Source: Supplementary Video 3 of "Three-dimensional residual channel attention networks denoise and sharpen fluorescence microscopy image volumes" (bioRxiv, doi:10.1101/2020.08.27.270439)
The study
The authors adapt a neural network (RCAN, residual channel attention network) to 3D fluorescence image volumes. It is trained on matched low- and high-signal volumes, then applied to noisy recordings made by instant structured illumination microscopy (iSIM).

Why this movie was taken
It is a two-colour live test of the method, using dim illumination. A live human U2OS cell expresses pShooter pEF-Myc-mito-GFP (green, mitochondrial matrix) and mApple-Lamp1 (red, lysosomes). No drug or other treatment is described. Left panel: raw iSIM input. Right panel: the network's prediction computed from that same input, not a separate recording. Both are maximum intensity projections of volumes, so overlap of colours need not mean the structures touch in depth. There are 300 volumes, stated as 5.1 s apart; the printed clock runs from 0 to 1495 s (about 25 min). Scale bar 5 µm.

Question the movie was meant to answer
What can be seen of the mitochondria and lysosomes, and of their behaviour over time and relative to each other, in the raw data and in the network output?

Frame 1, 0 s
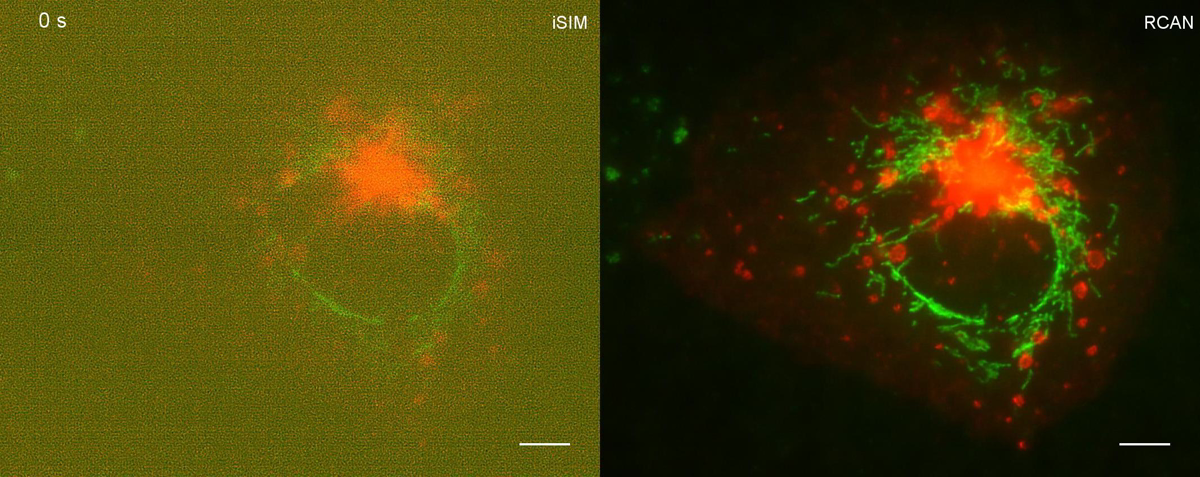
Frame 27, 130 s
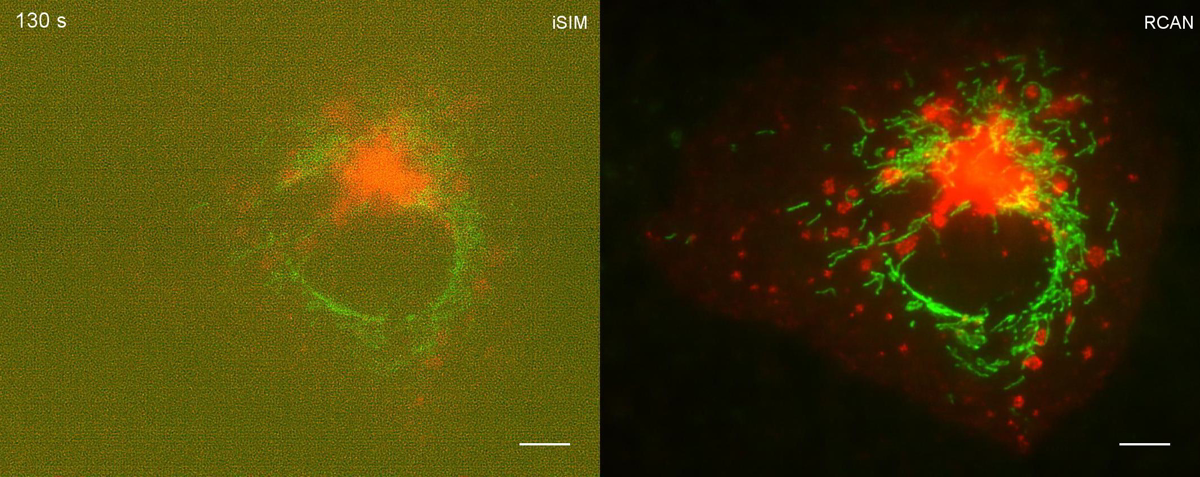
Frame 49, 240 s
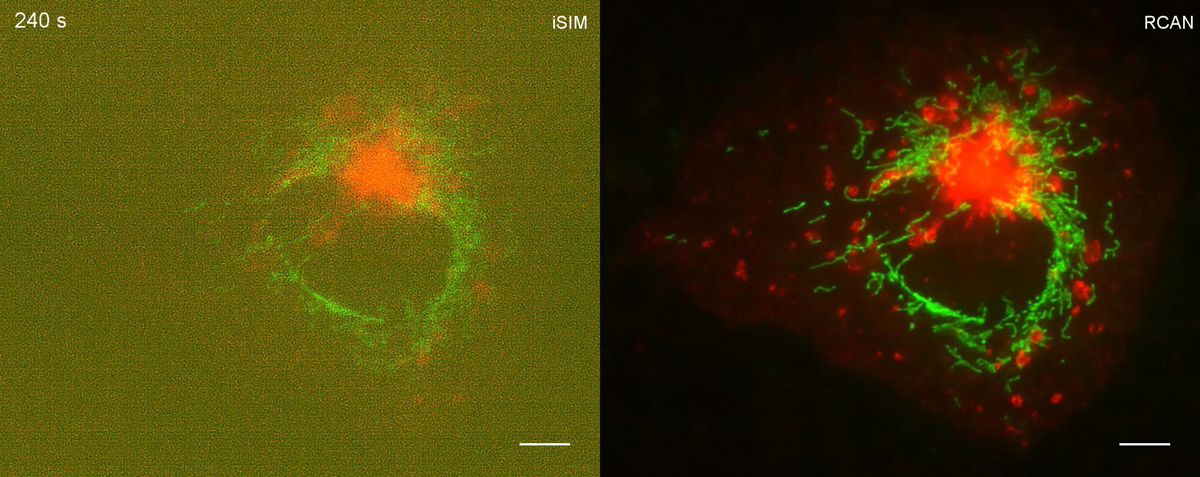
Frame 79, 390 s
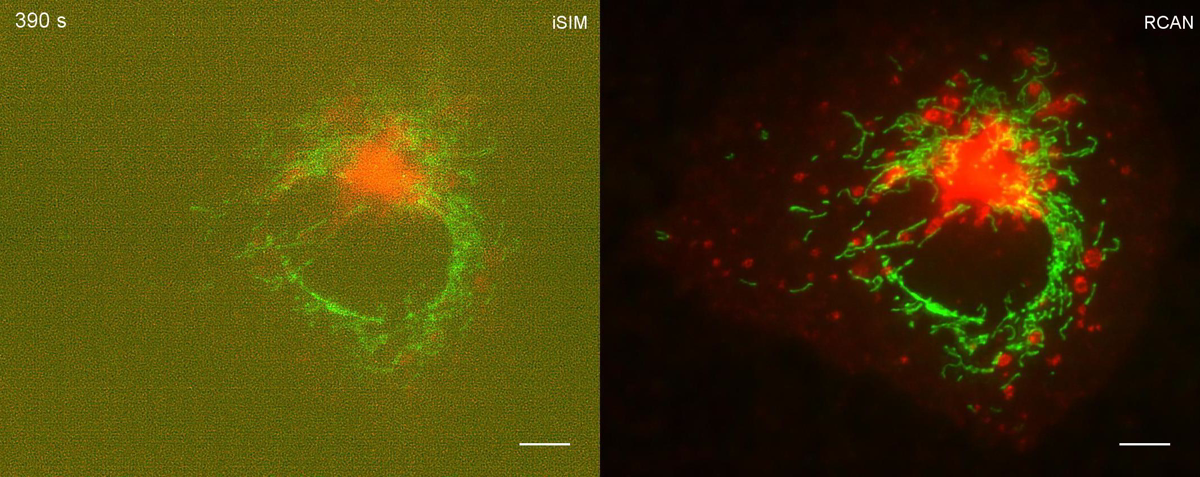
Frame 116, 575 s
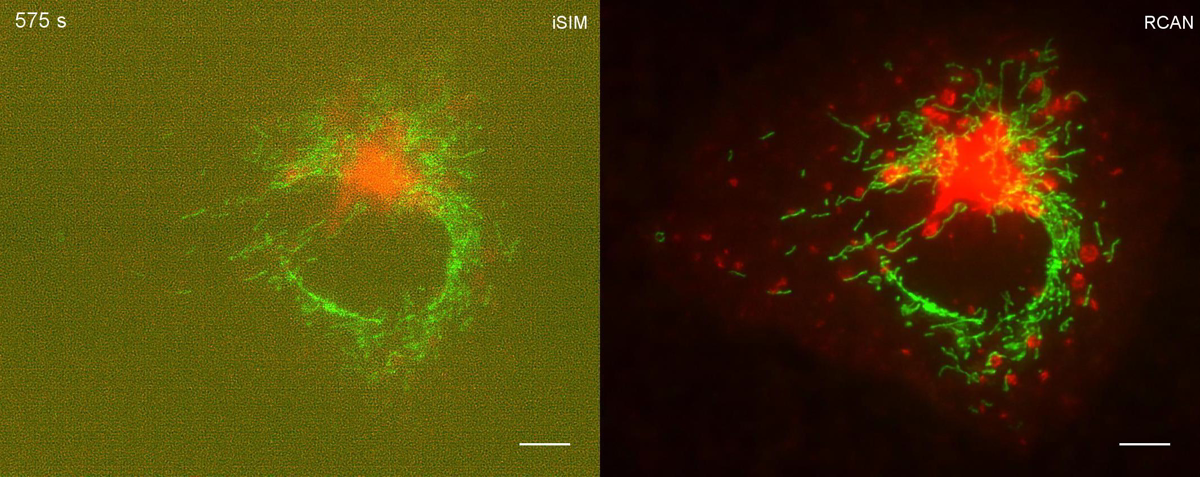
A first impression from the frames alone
Lamp1 material ends up in the gap of a mitochondrial tubule that first looked nearly continuous along this route. Frames: in the prediction at 0 s, one thin mitochondrion lines almost the whole route later used by the Lamp1 arm. It looks interrupted while Lamp1 sits there (about 210-340 s), is linked along the arm again by about 560-680 s, and breaks by about 710 s. From about 1270 s the gathered Lamp1 body lies between the looped piece at the pool and the tip of the outer tubule. Inference: the 'tip follows Lamp1' behaviour may be the lasting result of a break at one Lamp1-occupied site, with Lamp1 keeping the two ends apart or marking the break. Chance overlap of two structures on one microtubule bundle could look the same.

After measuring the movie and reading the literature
Lysosome material sits in an already-existing mitochondrial gap
In one cell, lysosome material lies between two mitochondrial ends at the close of the movie, but the network-processed images show a similar gap, already holding lysosome material, from the first frame, so a break of one continuous mitochondrion is not needed; a very faint early bridge cannot be ruled out in the noisy raw images.

Tests the claim needs but that cannot be run here come first: tracing in the original volumes, matrix continuity by photoactivation, and Drp1, ER or microtubule labels. The movie is a projection of one cell. A base-rate test that could be run went against a special role for Lamp1: elsewhere in the cell Lamp1 lies in 21 of 93 facing mitochondrial gaps and on 43 of 186 flanking lines, 23% each.

The end state is real. From about 1270 s a Lamp1 body lies between the ring-like mitochondrion at the pool and the outer tubule tip, in 46 of 46 frames, with a gap of about 2.2 um. A temporary link between the pool-side mitochondrion and a hooked piece is present in 26 of 28 predicted frames at 560-695 s, though only 10 of 28 at a stricter threshold, and raw support is weak. The one separation, at about 700-720 s, happens beside the Lamp1 arm.

The starting point is not as claimed. In the prediction the pool piece and outer tubule are joined in 0 of 300 frames at any of three thresholds, and Lamp1 is in the gap in 20 of the first 20. At the same threshold the gap is 2.1 um at both 0 and 1495 s, its edges displaced by 0.8 and 1.2 um, though it narrows and widens in between.

Against this, raw averages of the early gap read 99-100, above all 60 nulls (maximum 97), where a visible tubule reads 102-106. Part is haze or colour bleed: raw green rises with raw red where no mitochondrion is predicted, and the late gap also reads near or above its null maximum. The early excess is larger, so a very faint early bridge stays possible, and I lowered my confidence.

Lamp1 is present both when pieces are linked and when apart, so its presence does not track separation. That Lamp1 keeps ends apart or causes the break is untested and has no support here.

After separating, the hook moves outward 1.2-1.6 um in about 35 s with the arm tip. By eye it stays there until about 850 s, but trackers fail after 755 s and step correlation was negative over seven steps. Carriage and shared track are equally possible inferences. Mitochondria moving with lysosomes in live U2OS cells were already described (PMC5670236), as were lysosomes at divisions (PMC8429648).

The source paper shows fission, fusion and contact near lysosomes at other sites (Fig. 1f, g). The lasting-break reading is not supported; what remains is one event of a known kind.

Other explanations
1. Break of one initially continuous tubule with Lamp1 keeping or marking the gap (first reader; about 12%). For: one separation beside Lamp1; faint early raw signal in the gap. Against: never joined in the prediction, 0 of 300; Lamp1 also present during the link, so it does not track separation; no Lamp1 enrichment in other gaps, 21 of 93 against 43 of 186.
2. The 560-700 s link and its loss are crossing or depth overlap only (about 40% for that sub-event). For: projection; hook dimmer than its neighbours; link fails in 18 of 28 frames at threshold 30. Against: one smooth curve for over 100 s, weak raw agreement.
3. Ordinary lysosome-adjacent fission at about 705-720 s (about 45% for that sub-event). For: known kind, Lamp1 adjacent. Against: n = 1, no depth, Drp1 or ER marker.
4. Network artefact for the faint link or the early gap (about 15%). For: raw evidence is weak for both. Against: raw averages show the same pieces and the late gap.
5. Chance neighbours on a shared track (compatible with the best explanation). For: gap base rate equals flank rate; tips no closer to Lamp1 than shafts, 17-27% against 16-24%. Both counts exclude the pool margin, and no microtubules are labelled.

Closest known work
Nearest opened: PMC5670236, live U2OS two-colour SIM; small mitochondria stay bound to a lysosome and move with it, and one is transferred between lysosomes. Same: mitochondrion moving with a lysosome, same cell type. Differs: dyes, and no preceding separation from a parent. What is left as new here is only the sequence of separation then co-movement at one Lamp1 arm, n = 1.
PMC8429648 (opened): lysosomes recruited with ER to mitochondrial divisions; ORP1L-positive lysosomes at 43 of 74 (58.1%). Same: Lamp1 beside a division. Differs: markers and statistics; no lasting gap in the passages read.
Abstract only: PMC9314359 (induced contacts cause fission), PMC9437119 (mitochondrial Mid51/Fis1 and lysosome untethering), PMC11318672 (mitochondria hitchhiking on ER).

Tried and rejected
Raw early-gap test: came out partly against my reading (above all 60 nulls), so the earlier wording 'near background' is withdrawn. Frame-by-frame box-to-box connectivity in the raw panel: too noisy. Hook trackers: one lost at 755 s, one merged with the outer tubule afterwards; no long-range towing claim. Step-by-step correlation of hook and tip was negative (-0.79, seven steps), which does not support tight coupling but is too short to exclude it. Tip and gap enrichment at Lamp1: none. Green-edge imprint in decoded red: red along thin mitochondria not used. Cannot be run from the movie: 3D traces, matrix continuity by photoactivation, Drp1, ER and microtubule labels.

